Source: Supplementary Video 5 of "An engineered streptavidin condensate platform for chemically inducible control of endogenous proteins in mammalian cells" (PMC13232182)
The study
The authors express streptavidin fused to a self-assembling scaffold domain (PB1), designed to form condensates in the cytosol. Proteins tagged at their own genes with a short streptavidin-binding peptide (SBP) can bind the streptavidin; biotin binds it far more tightly and competes with SBP. They test this as a way to control endogenous proteins.

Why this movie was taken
It applies the system to cytoplasmic dynein, a minus-end-directed microtubule motor. The cells are human HT-1080 with both DYNC1H1 (dynein heavy chain) alleles tagged with SBP-mNeonGreen, transfected with PB1-streptavidin (no fluorescent tag) and HaloTag-RAB7A. Stacked panels: top, endogenous SBP-mNeonGreen-DYNC1H1 (green); middle, HaloTag-RAB7A, a late endosome marker labelled with a far-red HaloTag dye (magenta); bottom, merge. Live fluorescence imaging, 60x objective, one frame every 30 s, from -3 to 30 min; 2 mM biotin is added at time 0 ("+ Biotin" label). Scale bar 10 µm.

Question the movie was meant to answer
How are the dynein heavy chain and RAB7A-marked late endosomes distributed in the cell before and after biotin, and does either distribution change, when and where?

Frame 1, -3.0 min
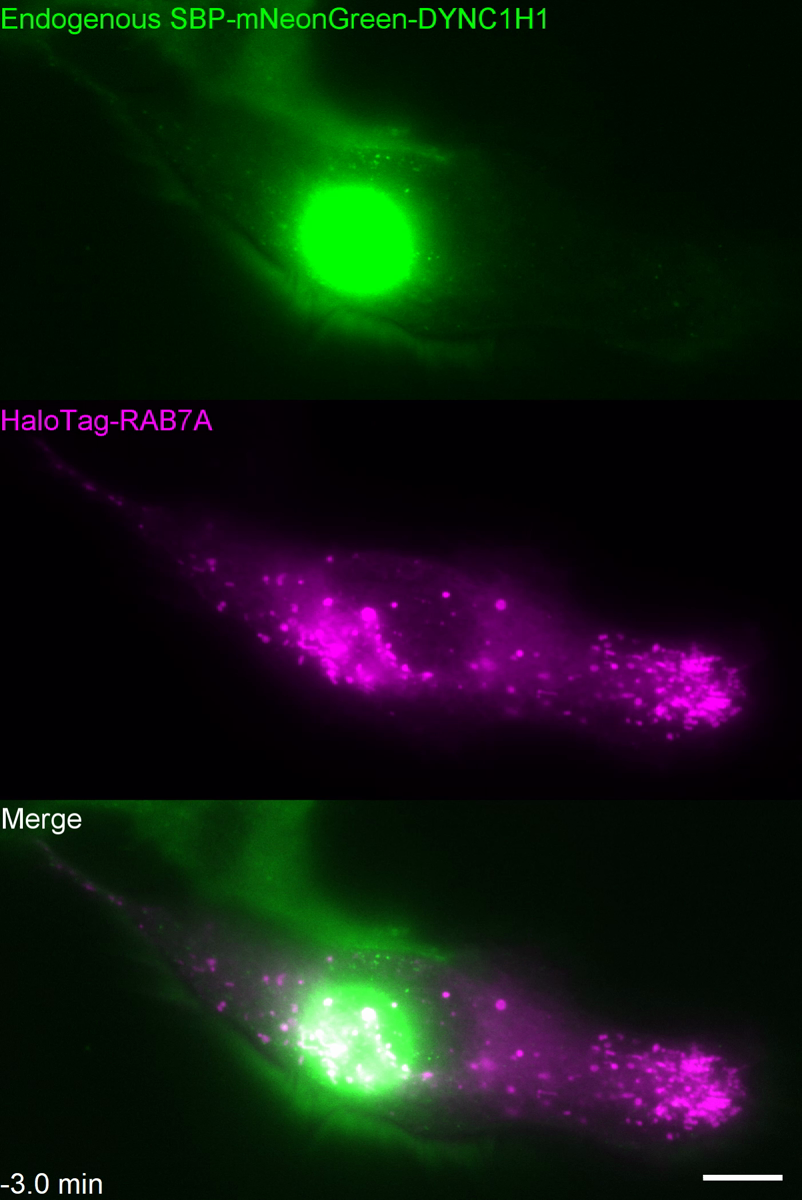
Cytoplasmic dynein walks toward microtubule minus ends, usually gathered near the nucleus. It normally hauls late endosomes inward via RAB7A and adaptors such as RILP and dynactin, while kinesins pull them outward, so endosome position reports the balance between these motors. Here both dynein heavy-chain alleles carry SBP, letting an unlabelled PB1-streptavidin condensate capture the motor. Biotin should outcompete SBP and free it, testing whether dynein leaves the condensate and whether inward transport then resumes.

Before biotin, the cell holds most of its visible dynein in one rounded body that looks 13 to 15 µm across. Its cytosol is dimmer than that of apparent neighbouring cells, as expected if the soluble pool has been drained, although a few dynein puncta remain outside. The body's signal is saturated and glows beyond its edge, so the condensate itself is probably smaller and early loss could go unseen.

RAB7A endosomes are split between a dense cluster at one end of the cell, about 40 µm from the condensate, and a group overlapping the condensate, with scattered vesicles between. The distal cluster fits kinesin winning when dynein is unavailable, but one frame cannot prove this. The second group may be tethered through captured dynein, or simply sit near the centrosome, or above or below the condensate.

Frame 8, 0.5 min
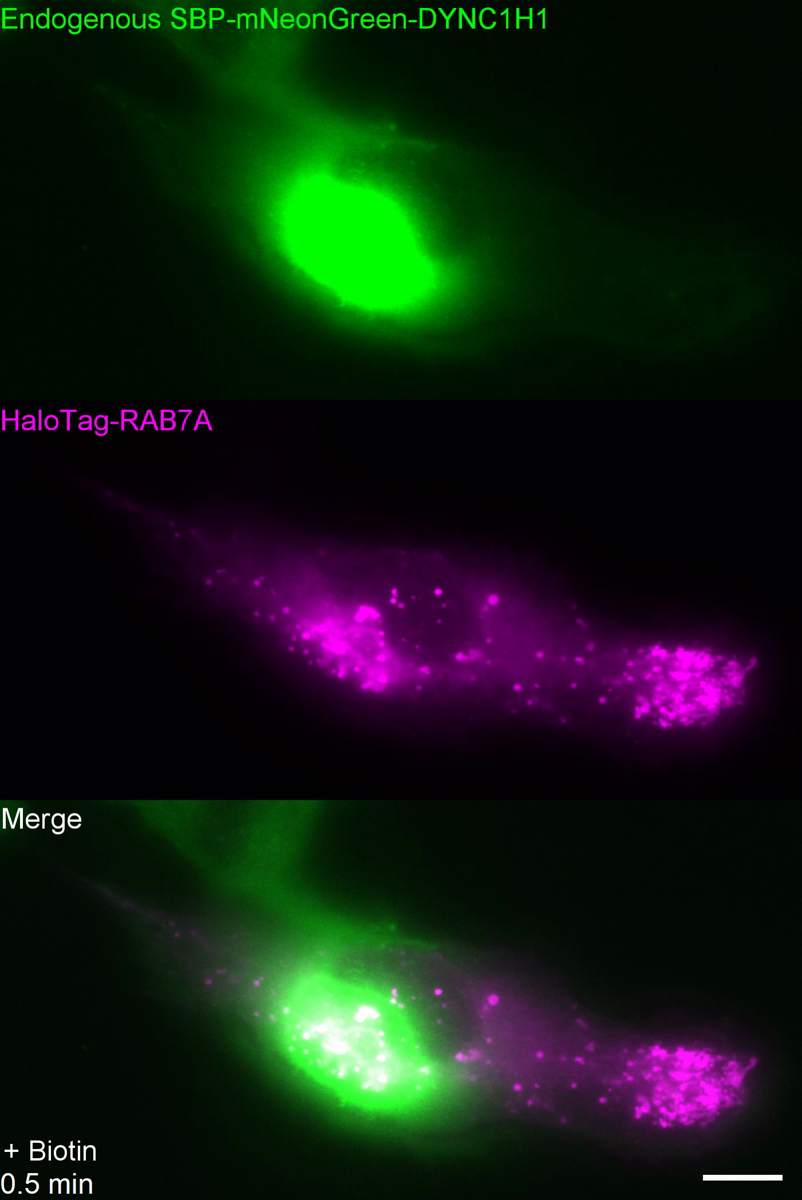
Dynein appears to begin leaving the condensate within 30 s of biotin. Until time 0 the condensate stayed round and stable. Now its saturated dynein signal is broader and elongated, surrounded by haze, and bends around a RAB7A-poor oval that is probably the nucleus. Biotin entering the cell and occupying streptavidin as SBP lets go would explain this, with freed dynein spreading first into adjacent cytosol; the distant end has not clearly brightened. Because PB1-streptavidin is unlabelled, the scaffold itself may instead have deformed. A focus shift may add some blur and hide the small dynein puncta.

RAB7A endosomes have not visibly redistributed inward. The distal cluster became more compact before biotin, when dynein was still captured, so its tightening cannot be a biotin effect; it fits continued outward kinesin transport. The other group remains over the dynein-rich region, so whether captured dynein tethers it is still open.

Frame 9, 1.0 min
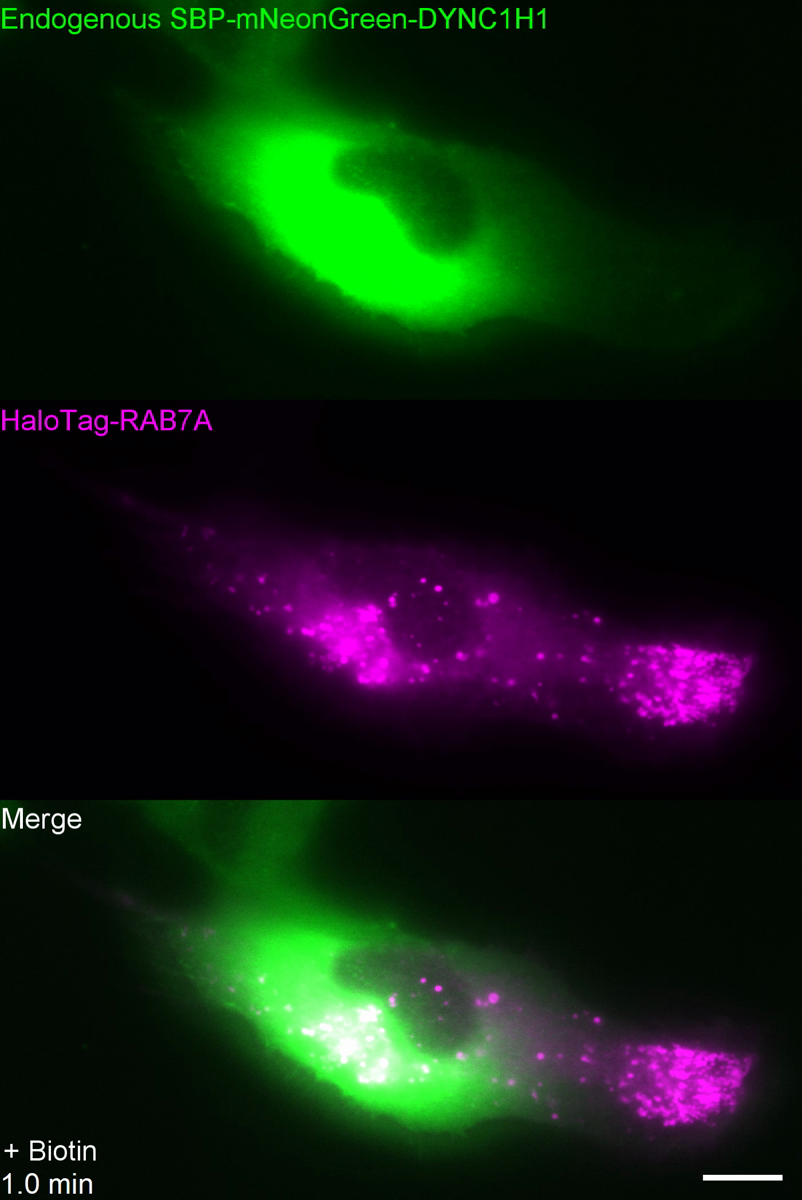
Dynein is now clearly escaping into the cytosol. In 30 s the compact, saturated body has given way to a broad crescent that fills the cytoplasm on one side of the nucleus, reaches the cell margin, and fades gradually beyond the far side of the nucleus. This weakens the idea that the scaffold merely deformed. Scaffold dispersal along with dynein also looks unlikely: in the authors' companion movie of kinesin-1, a labelled PB1-streptavidin scaffold keeps its size and brightness while its captured motor leaves. The spread over several micrometres fits diffusion of freed motor as biotin occupies streptavidin. The sharply dark, indented oval supports its identification as the nucleus: the dynein complex is too large to diffuse freely through nuclear pores. Saturation still hides any remaining condensate core.

Dynein remains scarce at the distal end, where its signal is barely above its level before biotin, and the RAB7A endosomes there stay as densely clustered as before, with no clear inward movement. Too little motor may have arrived, or adaptor and microtubule engagement may take longer. The juxtanuclear endosomes also stay together as the dynein spreads, so they probably do not depend on an intact condensate, though a hidden remnant could still hold them.

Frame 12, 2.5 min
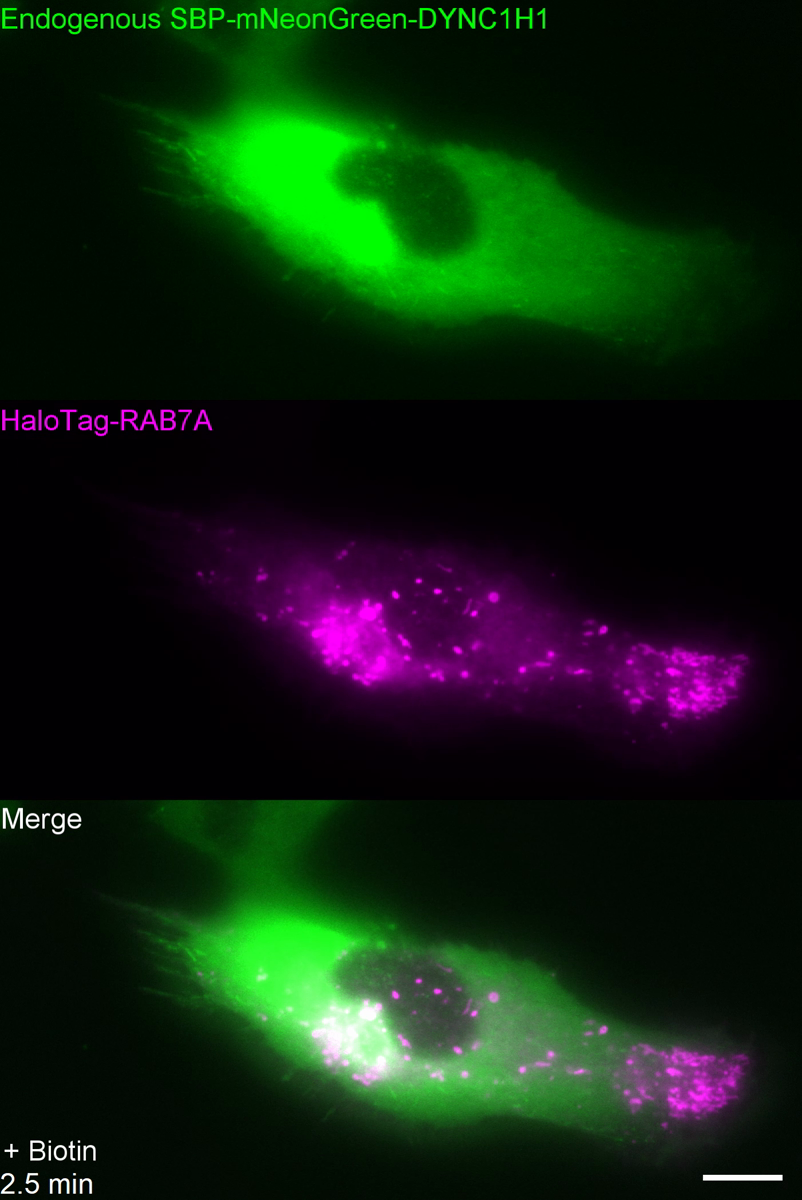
Freed dynein is now reaching the far end of the cell, and late endosomes there appear to be starting inward. The saturated dynein reservoir shrinks steadily and withdraws from beneath the nucleus, while cytosol beyond the nucleus brightens in a gradient toward the distal tip. This fits continued release and diffusion, with the nucleus probably narrowing the route. Small dynein puncta and short streaks also emerge across the cytoplasm and along thin processes at the opposite end; some released motor may be binding microtubules or their plus ends, though tubulin is not labelled.

The distal RAB7A cluster starts to thin between 1.5 and 2 min, just as dynein around it begins to brighten, and by 2.5 min it has lost roughly 40% of its signal while local dynein has only a little more than doubled. A small fraction of the motor may therefore be enough to start clearance. More endosomes, several elongated along the cell axis, now lie between the cluster and the nucleus, as expected if dynein is pulling them inward. Elongation could be stretching or motion during exposure, and individual runs cannot be traced at 30 s intervals. The juxtanuclear group persists as dynein drains around it, further weakening the tethering idea.

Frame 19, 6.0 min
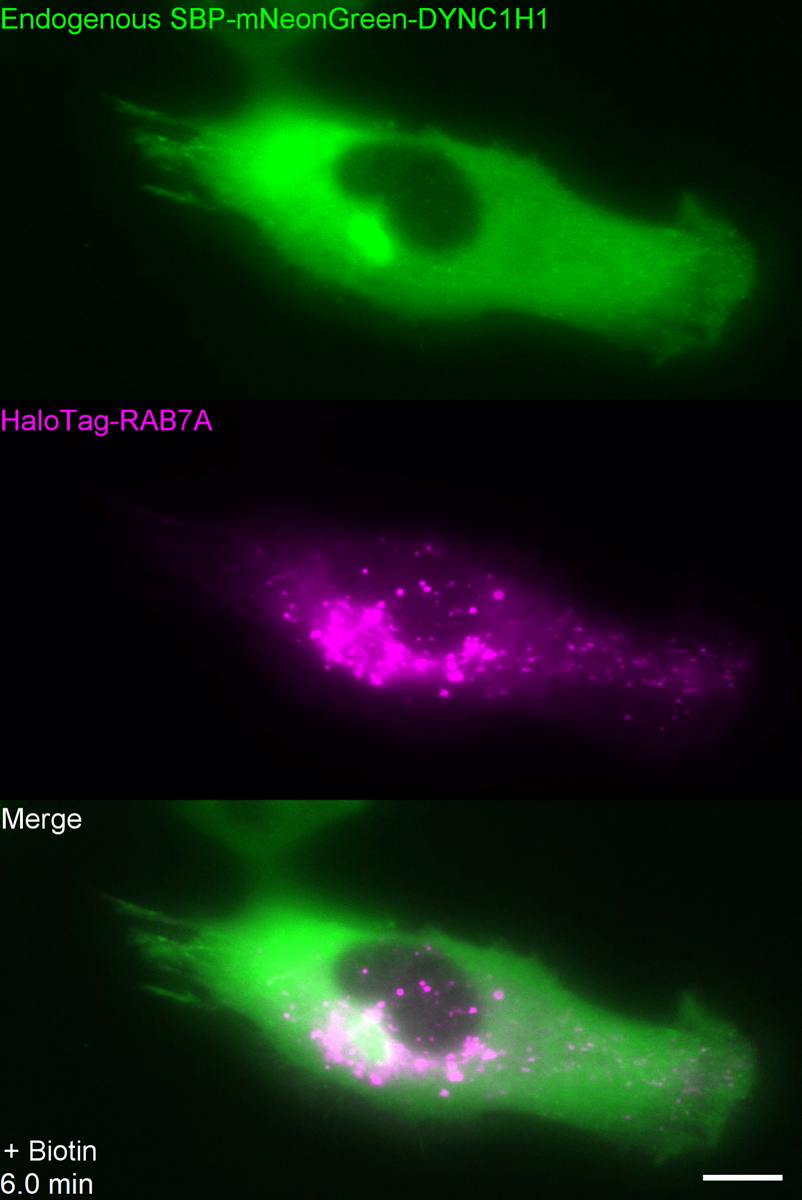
Dynein-driven inward transport now appears to outweigh kinesin. The distal RAB7A cluster thins fastest up to about 3.5 min and is half cleared by about 3 min, leaving only scattered, mostly small, dim vesicles by 6 min. Meanwhile late endosomes build up beside the nucleus, enlarging the juxtanuclear group and extending it along the nuclear margin; this opposing gain argues against bleaching or defocus alone. At half clearance, dynein around the cluster has risen only about 40% as far as it does by 6 min, so a partial pool seems to suffice and arrival of the motor probably sets much of the timing. Dynein runs at about 1.2 µm/s in other human cells (PMC13016606), fast enough to cross the roughly 40 µm between the two groups in under a minute if runs were continuous.

Freed dynein now fills the distal cytosol, flattening the gradient beyond the nucleus except over the last 15 µm or so, which stay dimmer and may be thinner. Dynein puncta at the distal margin may mark microtubule plus ends. That margin also spreads and ruffles, though a link to dynein is unproven.

The remaining dynein reservoir resolves into a broad area and a compact juxtanuclear body ringed by endosomes. The body could be residual condensate or dynein concentrated around the centrosome, so I dismissed tethering of the original juxtanuclear group too readily.

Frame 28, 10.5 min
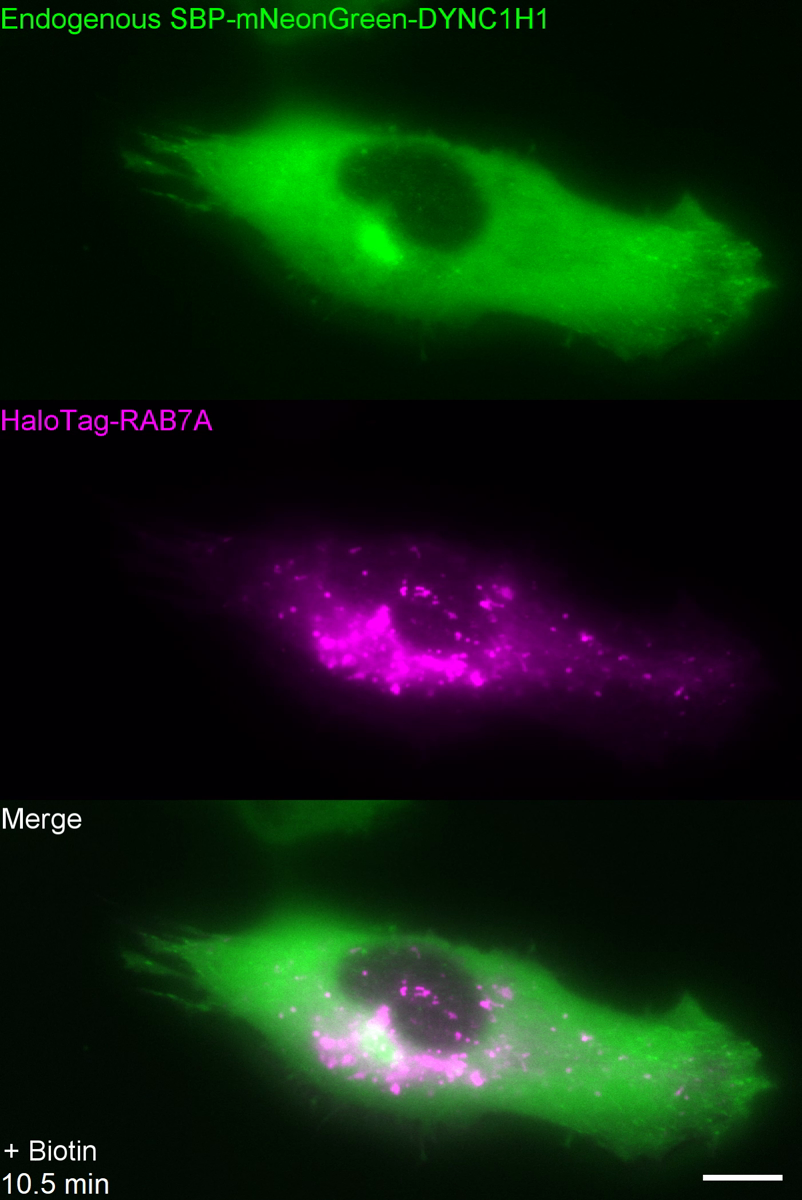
Late endosome transport is moving from bulk relocation to slow consolidation. The far end of the cell keeps losing RAB7A vesicles, but gradually, leaving a sparse set strung toward the nucleus. Meanwhile the juxtanuclear group packs more tightly into the nuclear indentation and becomes a nearly continuous band along the nuclear margin. The stragglers may lack enough dynein adaptors, or may still be shuttling between dynein and kinesin.

The two dynein reservoirs now behave differently. The broad one fades almost into the surrounding cytosol, as expected when its remaining motor is released and mixes. The compact body beside the nucleus shrinks and dims but persists. Because endosomes converge on it, a centrosomal dynein pool looks more plausible, though residual condensate would also shrink, and no centrosome marker is available.

Dynein puncta and short streaks become clearer at the distal margin, probably as motor loads onto microtubule plus ends. That margin pushes outward slightly while the thin processes opposite shorten, suggesting cell migration.

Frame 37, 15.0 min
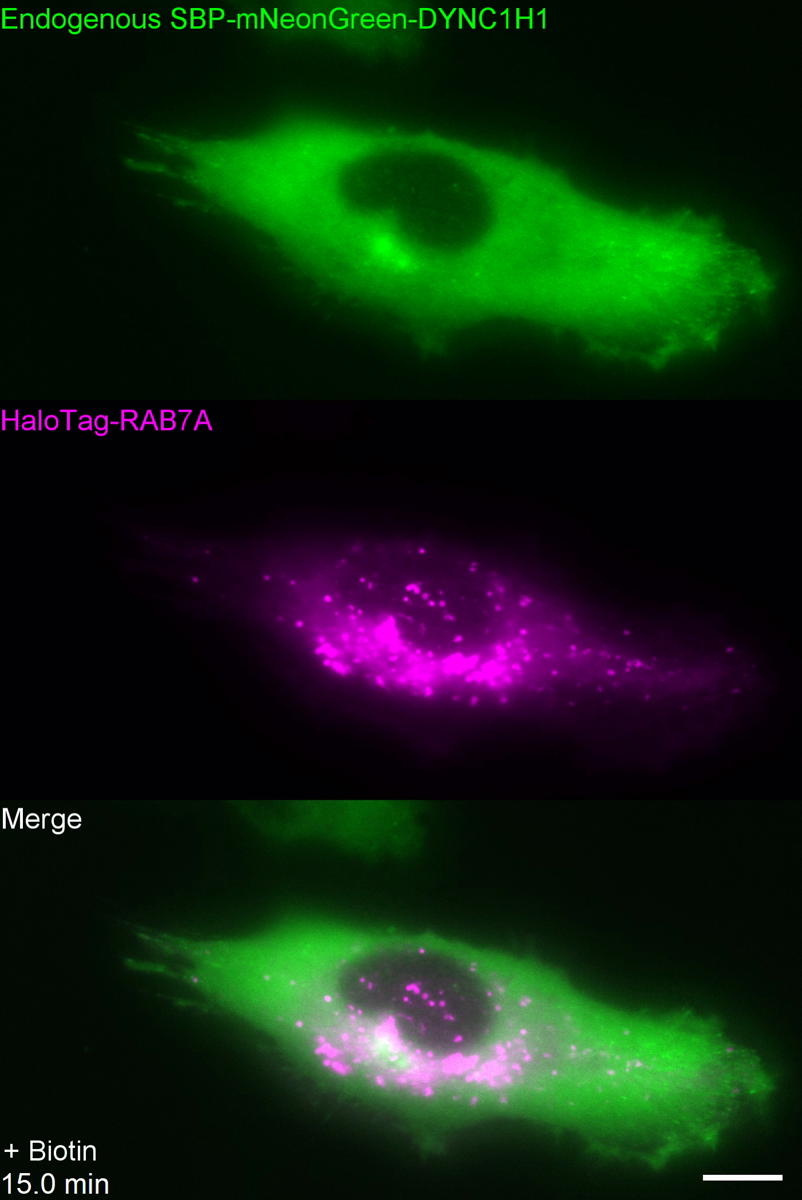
Late endosome distribution is approaching a steady state while the last concentrated dynein disperses. The compact body beside the nucleus keeps shrinking and by 15 min is a small bright focus with a few dimmer specks. Continued loss suggests that much of it was residual condensate still releasing motor, so I leaned too far toward a centrosomal pool; the remaining focus could still be centrosomal dynein.

The RAB7A endosomes stay packed along the nuclear margin as this body drains, so a large dynein-rich body is not needed to hold them there. Ongoing minus-end transport probably keeps them clustered. The band thickens on its distal-facing side, while small vesicles remain strung toward the far end and change position between frames without a clear net direction, as expected if dynein and kinesin are nearly balanced on them.

Dynein puncta and streaks persist at the distal margin, where one corner flattens and the adjacent edge ruffles outward, so that edge is still remodelling.

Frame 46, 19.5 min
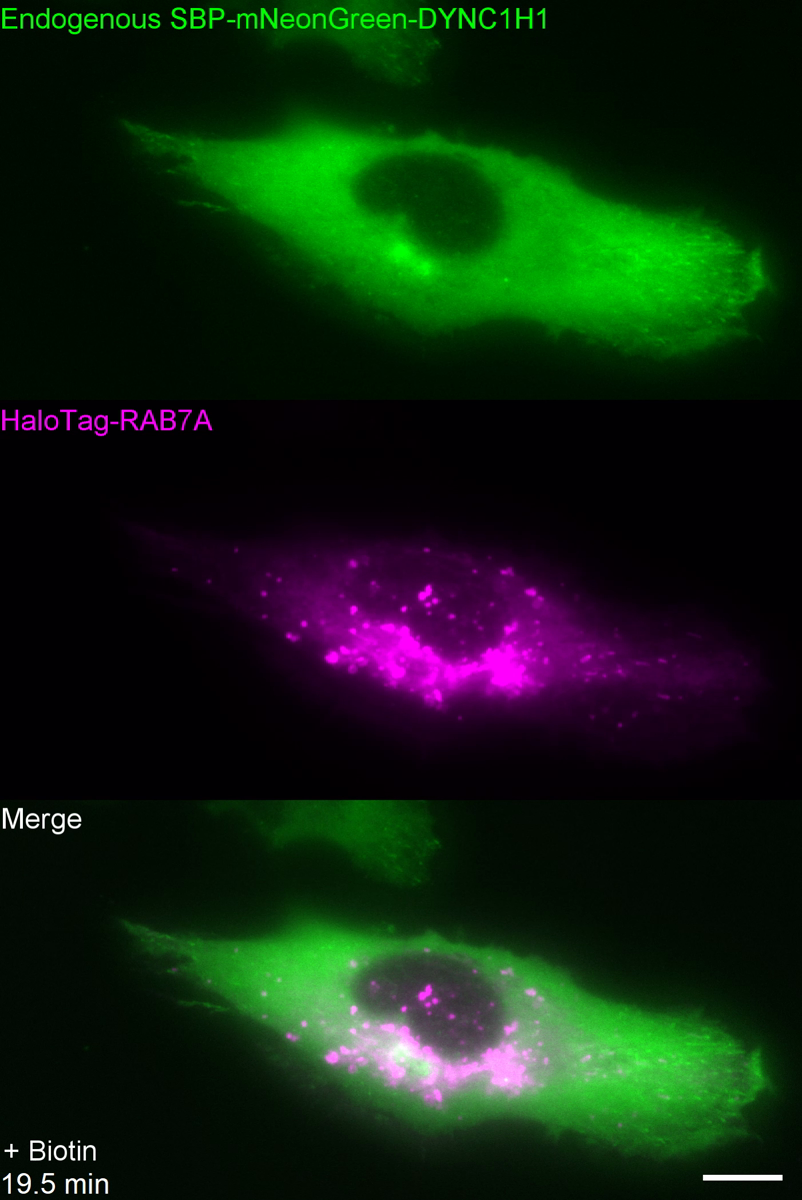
Late endosome distribution is now close to steady, with dynein apparently holding the perinuclear pool against kinesin. The RAB7A band stays beside the nucleus, but its distal-facing part gathers into a denser clump and vesicles above or below the nucleus draw together. Local clustering or tethering could contribute alongside transport. Small vesicles remain toward the far end and still change position, so some outward or bidirectional transport probably continues.

The juxtanuclear dynein focus barely shrinks further, resolving into a few adjacent spots. It shifts with the nucleus by roughly 2 µm toward the distal end. That slowdown and shared movement make centrosomal dynein somewhat more plausible again, although a residual condensate could also ride along.

Dynein streaks sharpen near the distal margin, many aligned with the cell axis, as expected for motor on microtubule plus ends. A neighbour without an obvious condensate shows similar marginal puncta, suggesting that released dynein has regained an ordinary distribution. The distal edge keeps remodelling, flattening in places and ruffling at its tip.

